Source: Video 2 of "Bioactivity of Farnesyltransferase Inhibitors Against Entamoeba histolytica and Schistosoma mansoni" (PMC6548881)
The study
The authors screen two known farnesyltransferase inhibitors, lonafarnib and tipifarnib, and 125 tipifarnib analogs in culture on two unrelated parasites, the amoeba Entamoeba histolytica and the blood fluke Schistosoma mansoni (larvae and adults). Worms are judged by eye for shape, motility, density, surface (tegument) and attachment to the well by their oral and ventral suckers.

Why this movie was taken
It shows the tipifarnib condition for adult worms; a separate movie shows the DMSO solvent control. Adults (42 days old, NMRI isolate, grown in hamsters) were kept in Basch medium at 37 °C, 5% CO2, and filmed after 24 h in 10 µM tipifarnib (assay solvent 0.1% DMSO). Five male worms are in view. It is a single panel from a colour camera on an inverted microscope, with no fluorescent marker; brightness and colour are those of the worms in transmitted light. Frame interval, duration, magnification and scale are not given.

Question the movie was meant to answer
What do the shape, appearance, movement and sucker attachment of adult male worms look like after 24 h in tipifarnib?

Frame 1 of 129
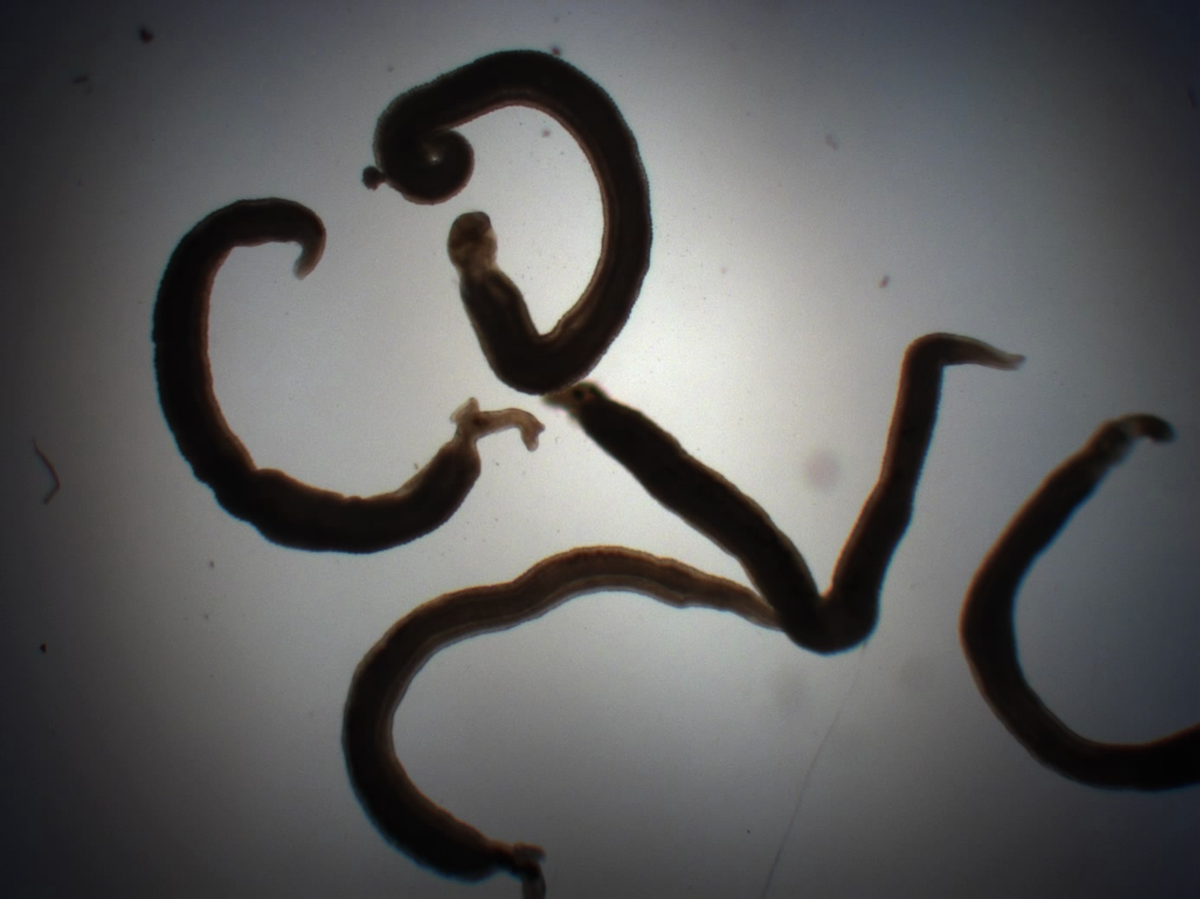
These are five adult male blood flukes, flatworms that normally hold themselves against flow in the host's veins. The muscular body ends in front in a slender forebody with an oral sucker at the tip, used for feeding and gripping, and a ventral sucker just behind it. The two suckers let the worm anchor and move by alternating grip. Behind them, the male's flanks fold into the gynecophoral canal that holds a female. Beneath the tegument, the living syncytial skin, circular and longitudinal muscles under nervous control bend and lengthen the body.

Tipifarnib blocks farnesyltransferase, which adds lipid anchors to proteins such as Ras-family GTPases; whether the worm enzyme is the relevant target here cannot be seen. The test is whether 24 h of exposure has impaired shape, tegument, movement or grip.

The worms still have elongated, continuous bodies without gross breakdown, but they lie bent, and one has a tightly coiled end. The leftmost worm shows its parts best: a thin, translucent forebody with the ventral sucker jutting from its base. The trunks are opaque, probably from thick tissue and gut pigment. Curling could be drug-induced contraction or a normal posture, and one frame cannot establish motility or attachment.

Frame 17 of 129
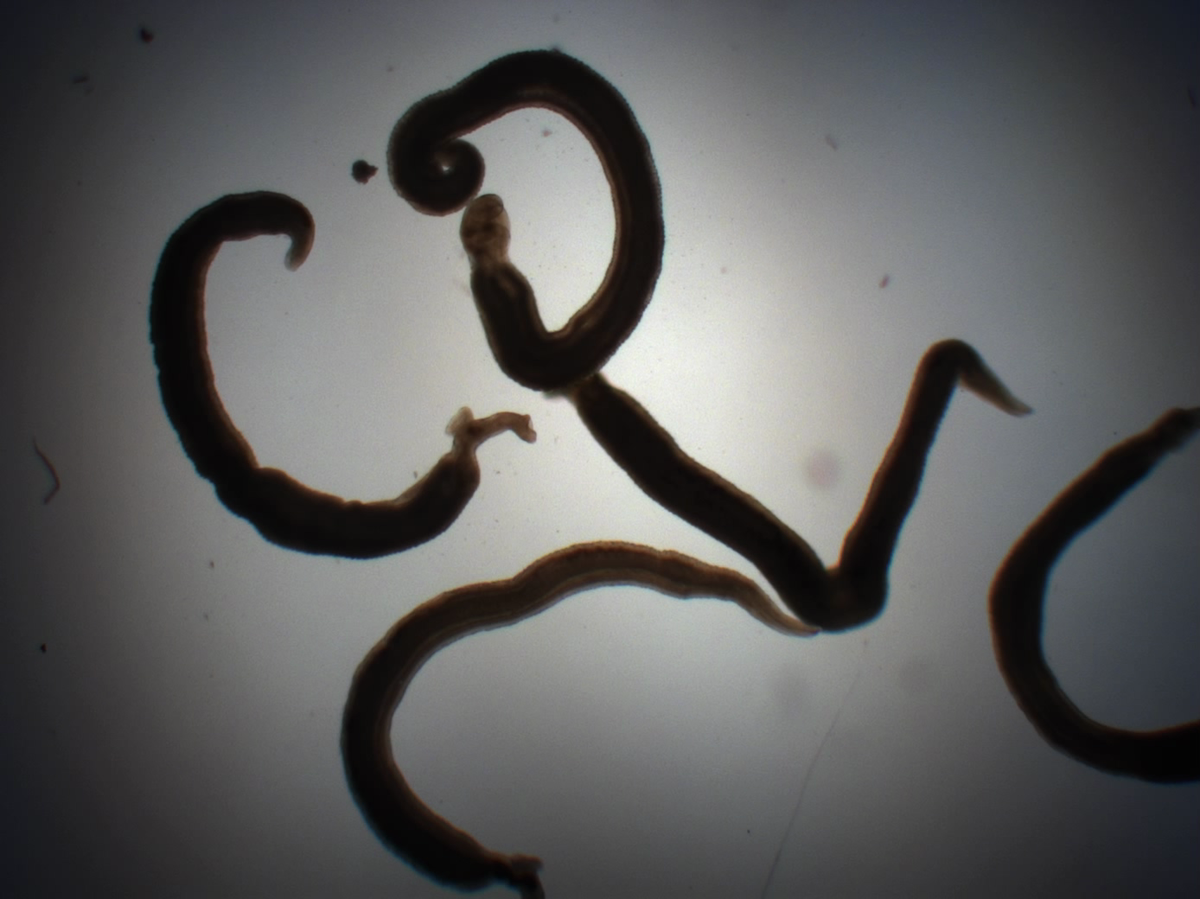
The worms are alive and their neuromuscular system still works: they bend actively, but each stays roughly in place. The coiled worm's tail opens into a simple hook and then rolls up again, so this coil is not a fixed contracture. Longitudinal muscle on one flank probably shortens, relaxes and shortens again.

The V-shaped worm swings its forebody to the leftmost worm's head, then back against its coiled neighbour, while its tail bends more sharply and its front trunk keeps the same width. The rightmost worm shifts its body and front end away from the others. The leftmost and lowest worms barely change, so activity is uneven.

The V-shaped worm's free-swinging head suggests its oral sucker is not holding the well. The leftmost worm's ventral sucker juts sideways, apparently gripping nothing. Staying in place is not itself a sign of weak grip: males in the DMSO movie do not travel either, but one clearly pivots around a ventral sucker pressed to the well. No such pivot shows here. No body outline shows gross tegument breakdown.

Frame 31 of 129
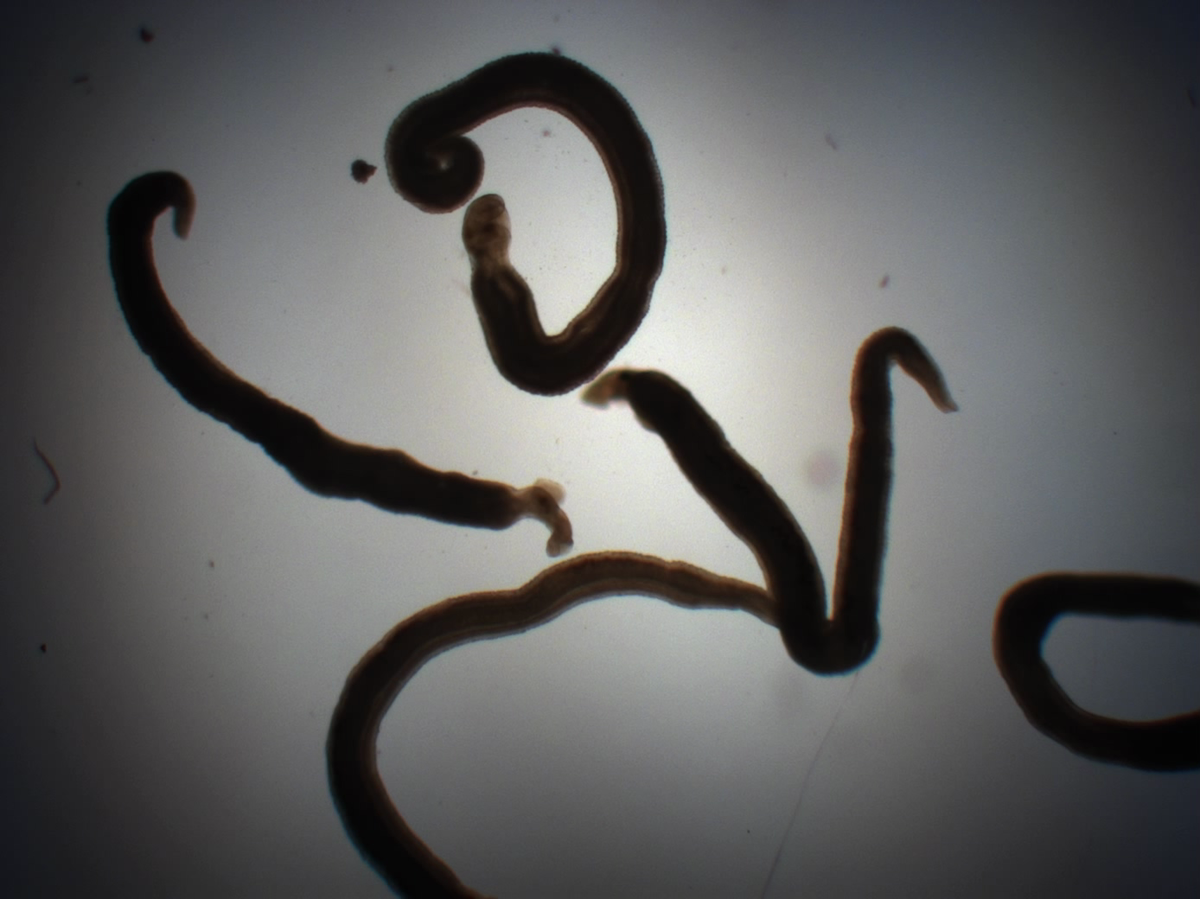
The worms still generate coordinated muscle contractions, but at different tempos. The leftmost worm lies almost still for most of the interval, then abruptly straightens from a C-shape. Its head swings toward the lowest worm, its tail swings outward, and only a small hook remains at the tail tip. Longitudinal muscle on the outer flank probably shortened as the inner flank relaxed. This worm's earlier stillness was therefore a pause, not paralysis.

The V-shaped worm folds more gradually, its trunk closing like a hinge, and the rightmost worm bends into a tight U. The lowest worm shifts until its front end leaves view. The coiled worm now holds its tail roll almost unchanged, which could mean sustained muscle tone or simply rest.

The leftmost worm's head and protruding ventral sucker sweep sideways together, so neither sucker was holding the well firmly during that swing. Its straightening repositions the body without clear crawling, which fits weak grip but doesn't show that tipifarnib caused it.

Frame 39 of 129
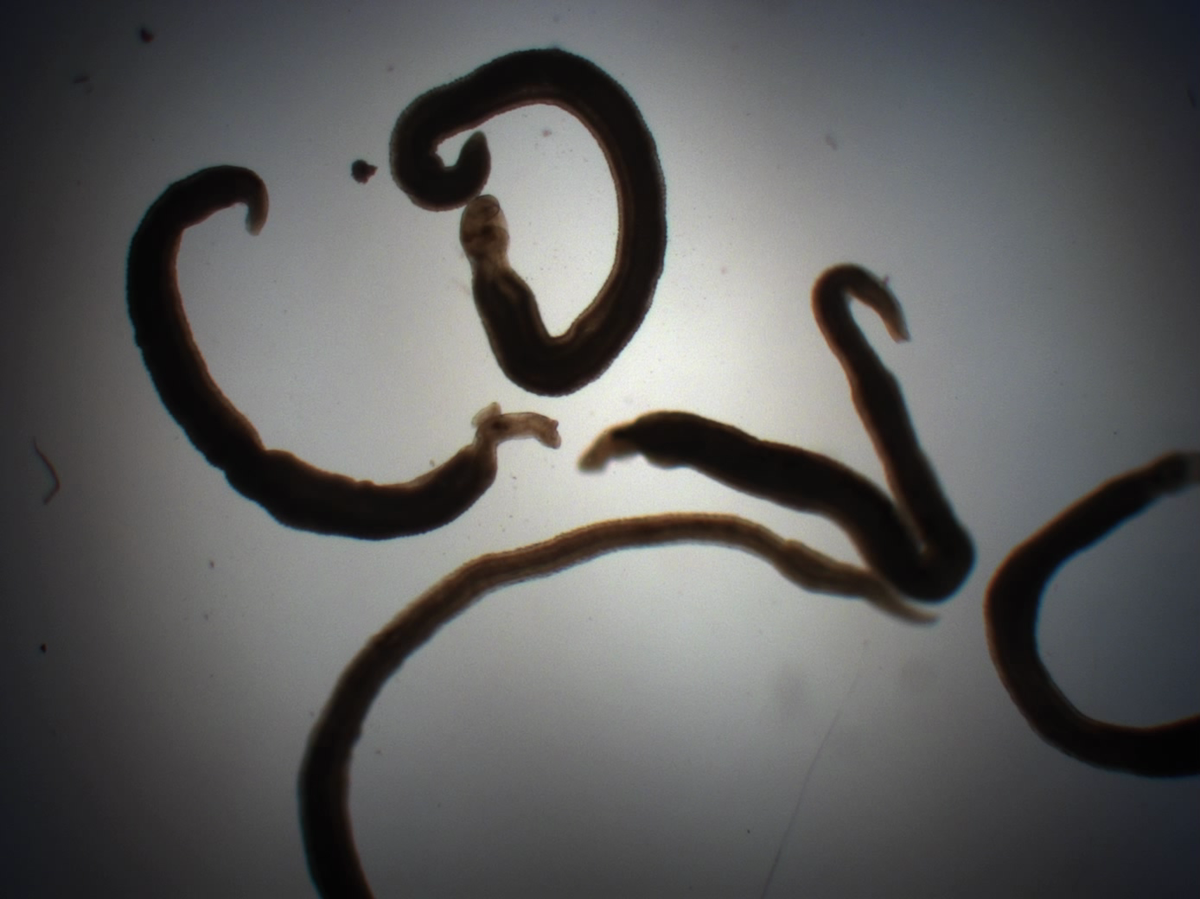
The worms can reverse their bends, so muscle that shortened can relax again. The leftmost worm undoes its straightening early on: it returns to a C, carries its head and ventral sucker away from the lowest worm, then holds still with its forebody stretched out. The coiled worm's tail starts to unroll late, which favours held muscle tone or rest over contracture; its head stays put, through grip or simple inactivity.

The lowest worm is the most vigorous. Its front end, with projecting suckers, sweeps briefly into view and out again, then its trunk becomes longer, thinner and paler. Circular muscle probably squeezed it while longitudinal muscle relaxed, thinning the tissue that light crosses. Its tail emerges beyond the V-shaped worm's bend just as that bend is displaced and its arms close, so pushing may add to the V-shaped worm's own contraction. The rightmost worm opens its U.

Muscle control thus persists after 24 h, while the sweeping heads still show no firm sucker hold.

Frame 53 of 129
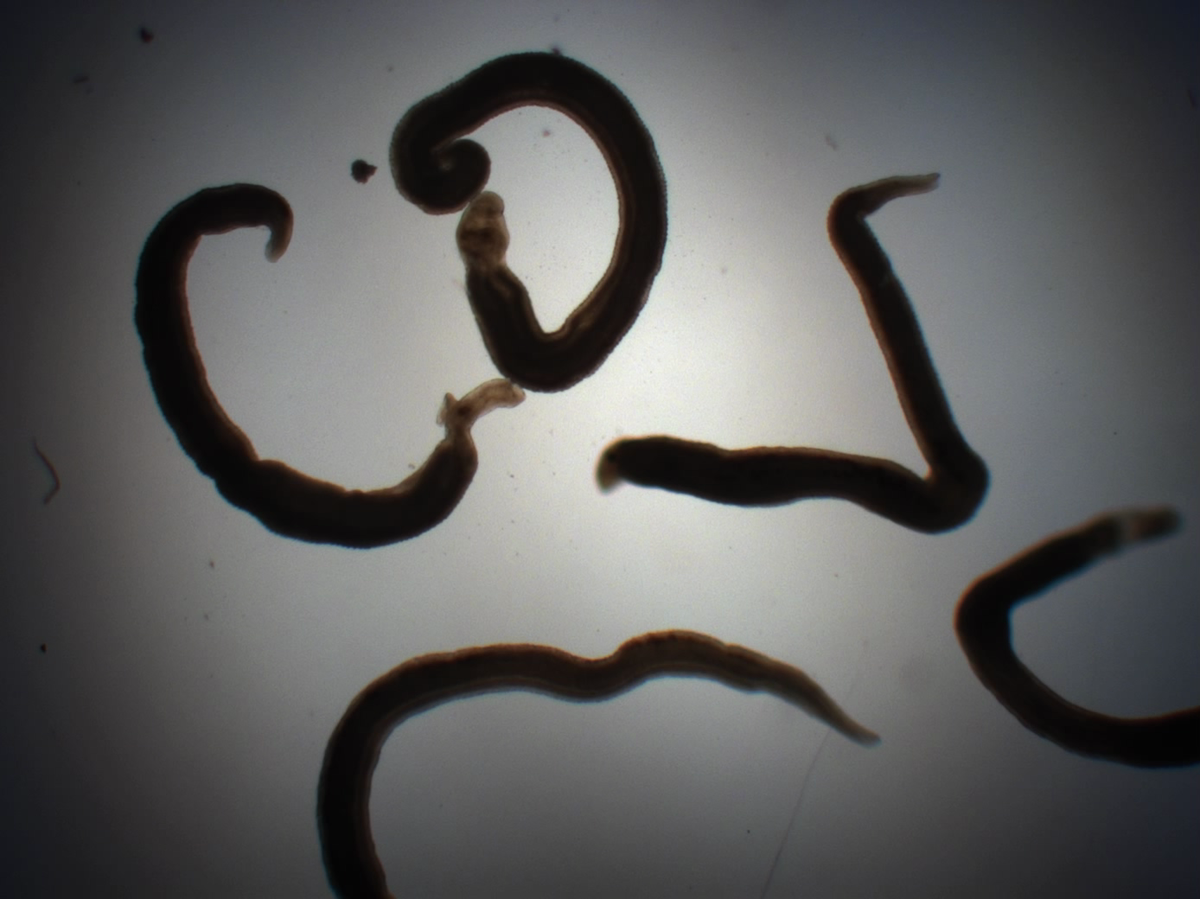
The lowest worm switches from stretching to bending and shortening. Its tail withdraws, a sharp S-bend forms mid-body and carries the tail back across the V-shaped worm, then the tail swings away. Opposite flanks probably contract at neighbouring levels, bending the body both ways. Its trunk thickens and darkens, supporting the idea that its paleness came from stretch, although part of the worm is out of view.

The V-shaped worm flicks its tail hook outward early, then keeps widening its V after the lowest worm has left. Continued pushing therefore cannot explain the opening; muscle or elastic recoil probably does. Its forebody shortens and tucks under.

The coiled worm's tail rolls up, briefly opens and rolls again, further evidence against contracture. The rightmost worm tightens then reopens its U, bringing its pale front end into view. The leftmost worm moves only late, lifting its head to the coiled worm's bend. Motility persists, still without clear crawling or sucker anchorage.

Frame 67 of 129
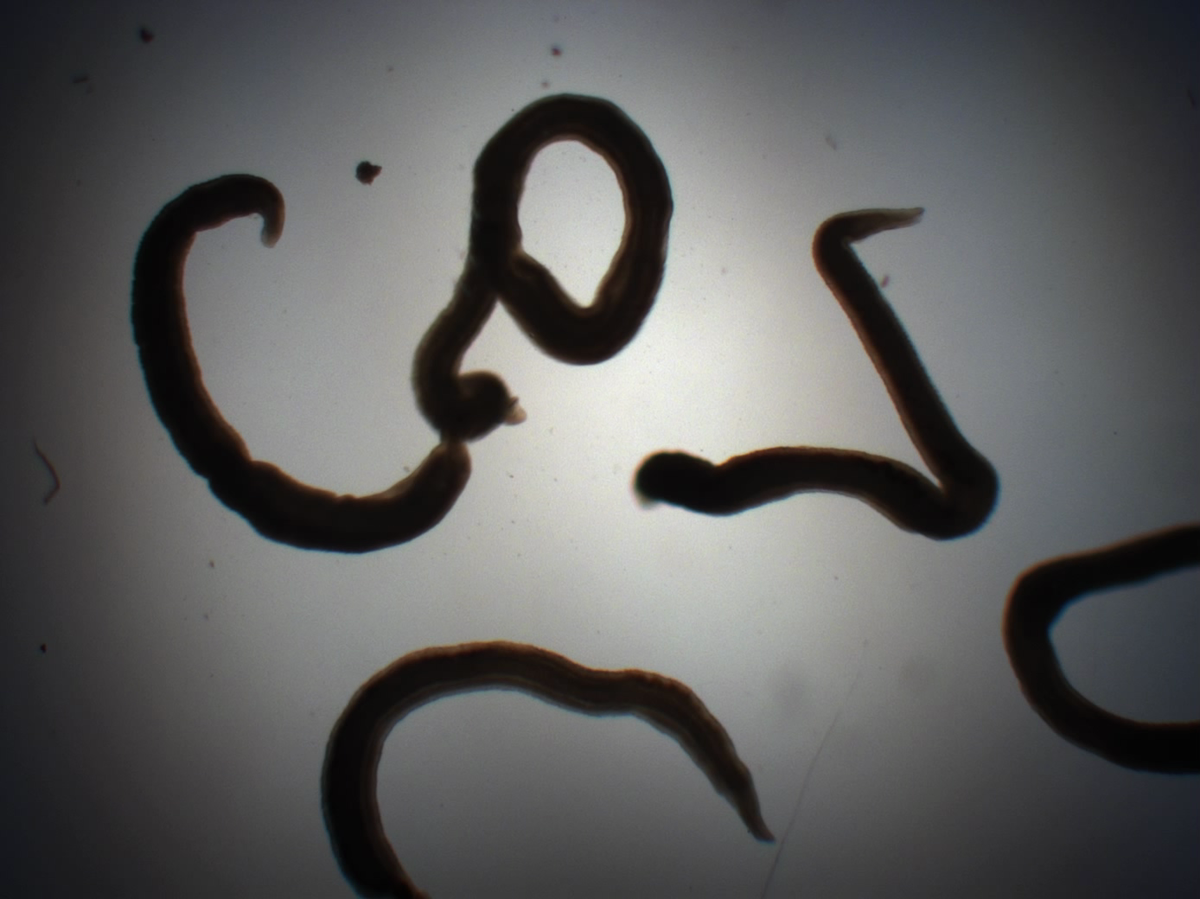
The coiled worm now makes the largest movement, a travelling bend that carries its tail through its own loop and out again. Its tail roll barely changes at first, then curls rapidly inward past the head, crosses the trunk, and swings back out over the head to land, tip still curled, on the leftmost worm's forebody. A wave of longitudinal muscle contraction probably moved along the inner flank and then relaxed, so the held roll was a resting posture, not contracture. While still visible, its head hardly shifted as the tail passed, which would fit sucker grip, but friction or contact with the bottom could do the same.

The lowest worm's tail beats down, up and down again, and the rightmost worm tightens and reopens its U as its front end leaves view. The V-shaped worm briefly pushes out its pale forebody, then tucks it back, showing that the forebody muscle still works. The leftmost worm's trunk rests. Vigour remains uneven, and none of the worms clearly crawls.

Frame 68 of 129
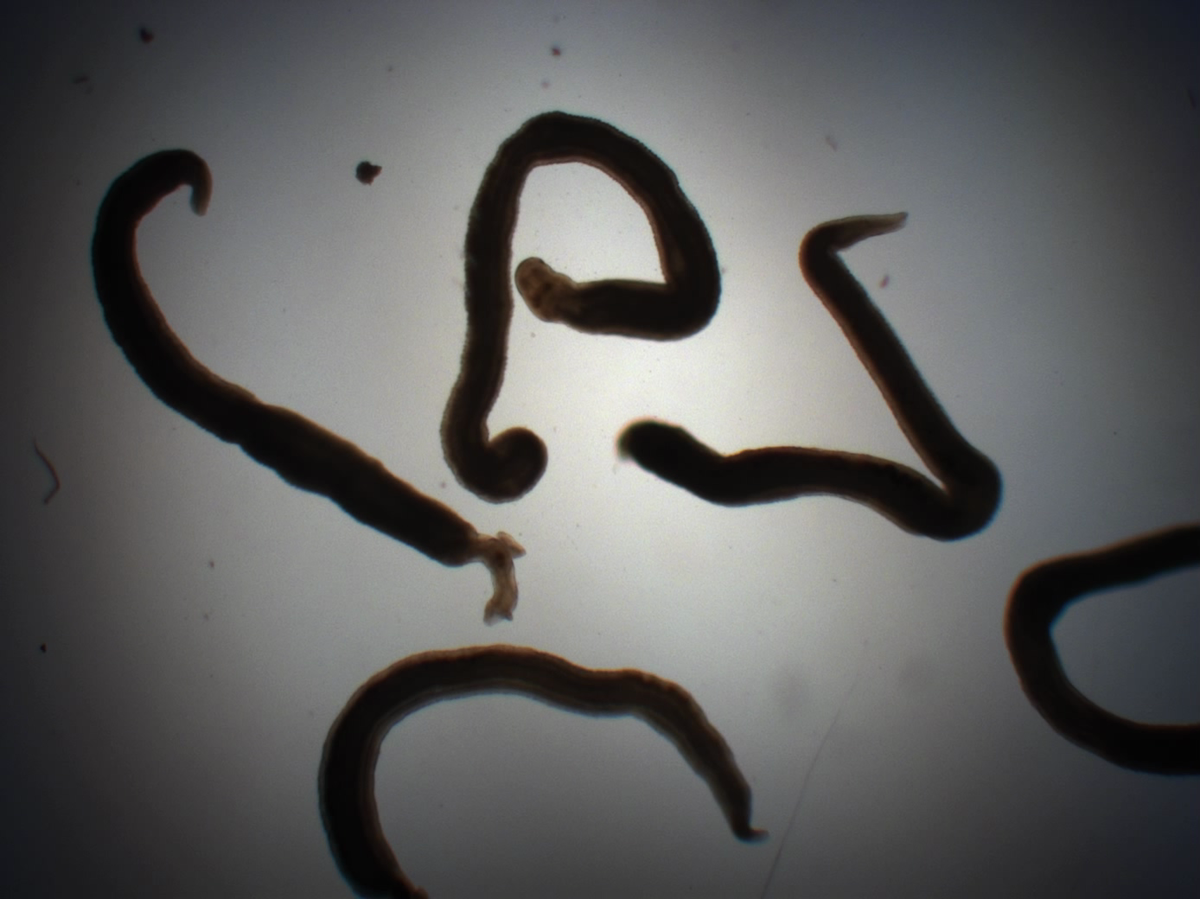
The two touching worms separate as their muscles change the bends they were holding. The leftmost worm opens the front half of its C: the trunk straightens, the hooked tail moves outward, and the pale forebody swings out from under its neighbour's tail toward the lowest worm. Longitudinal muscle on the inner flank probably relaxed while the outer flank shortened. The oral and ventral suckers travel with the head, so neither was fixed to the well, although contact with the neighbour may have prompted the movement.

The coiled worm reshapes its loop and swings its front trunk round by roughly a right angle. A blunt, probably contracted forebody comes into view nearly two body widths from where its head was last seen before the tail covered it, while its tail tip stays curled. Its earlier steadiness was therefore not firm sucker grip. Its finely bumpy outline fits the tubercles of a normal male tegument, with no gross blistering or peeling at this resolution.

The other three barely change, which gives no sign of a long gap in the recording. The big move probably took place within one ordinary frame interval, but that interval is unknown, so speed cannot be given.

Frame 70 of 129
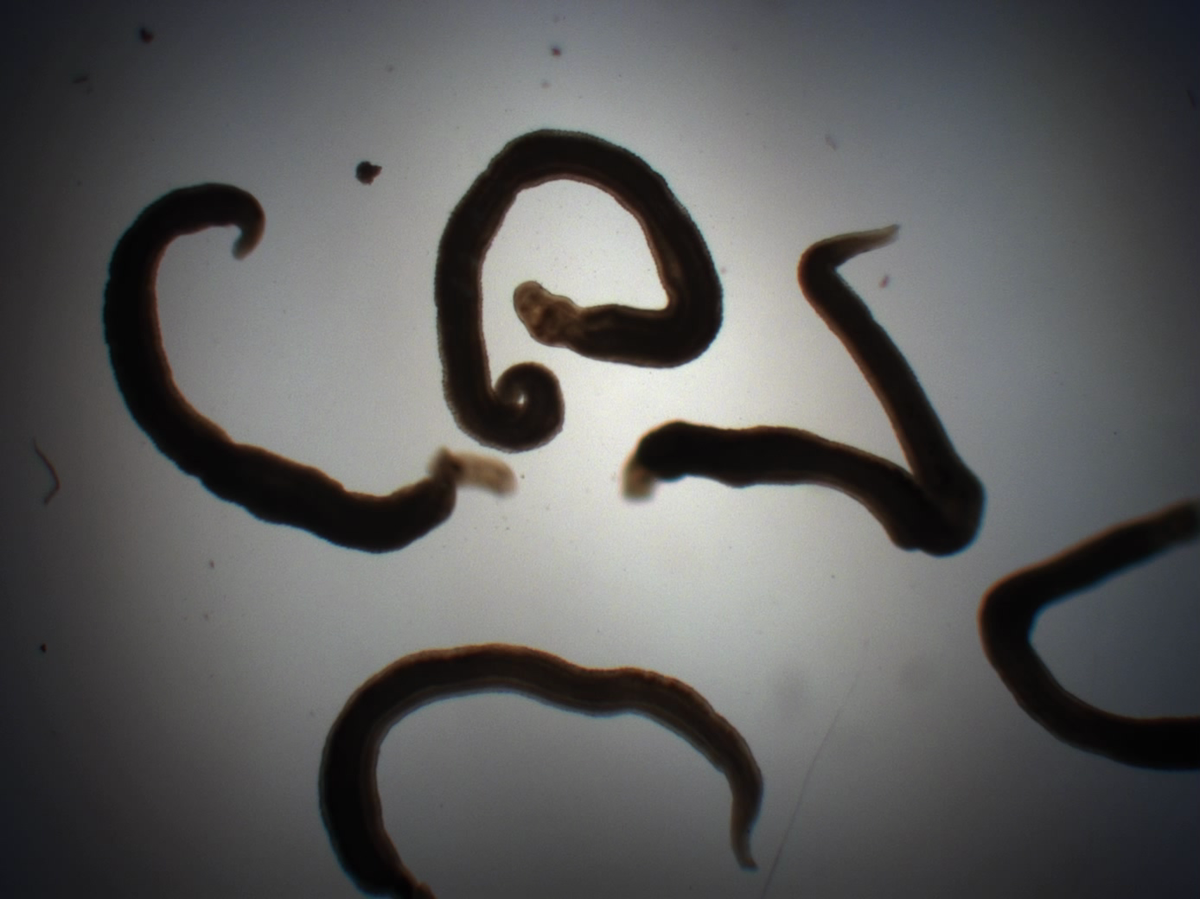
The leftmost worm reverses its straightening: longitudinal muscle along the inner flank probably shortens again, restoring the C, lifting the head toward the coiled worm and drawing the tail hook inward. The change is slight at first, then larger. Its forebody swings round and blurs together with the ventral sucker while the trunk behind stays sharp, so the head is either raised off the well floor or moving fast. Either way, neither sucker is anchoring it.

The coiled worm winds its tail into a tighter spiral, while its forebody stays short and blunt. After its large swing the head now slides only about a third of a body width along with the loop, again without sign of a fixed sucker.

The V-shaped worm bends its front end and uncovers a pale, out-of-focus forebody, probably also held off the floor. The lowest worm only curls its tail down, and the rightmost worm shifts its bend toward the others. Muscle control persists without visible anchorage, unlike the DMSO male whose trunk swings around a ventral sucker held on the well.

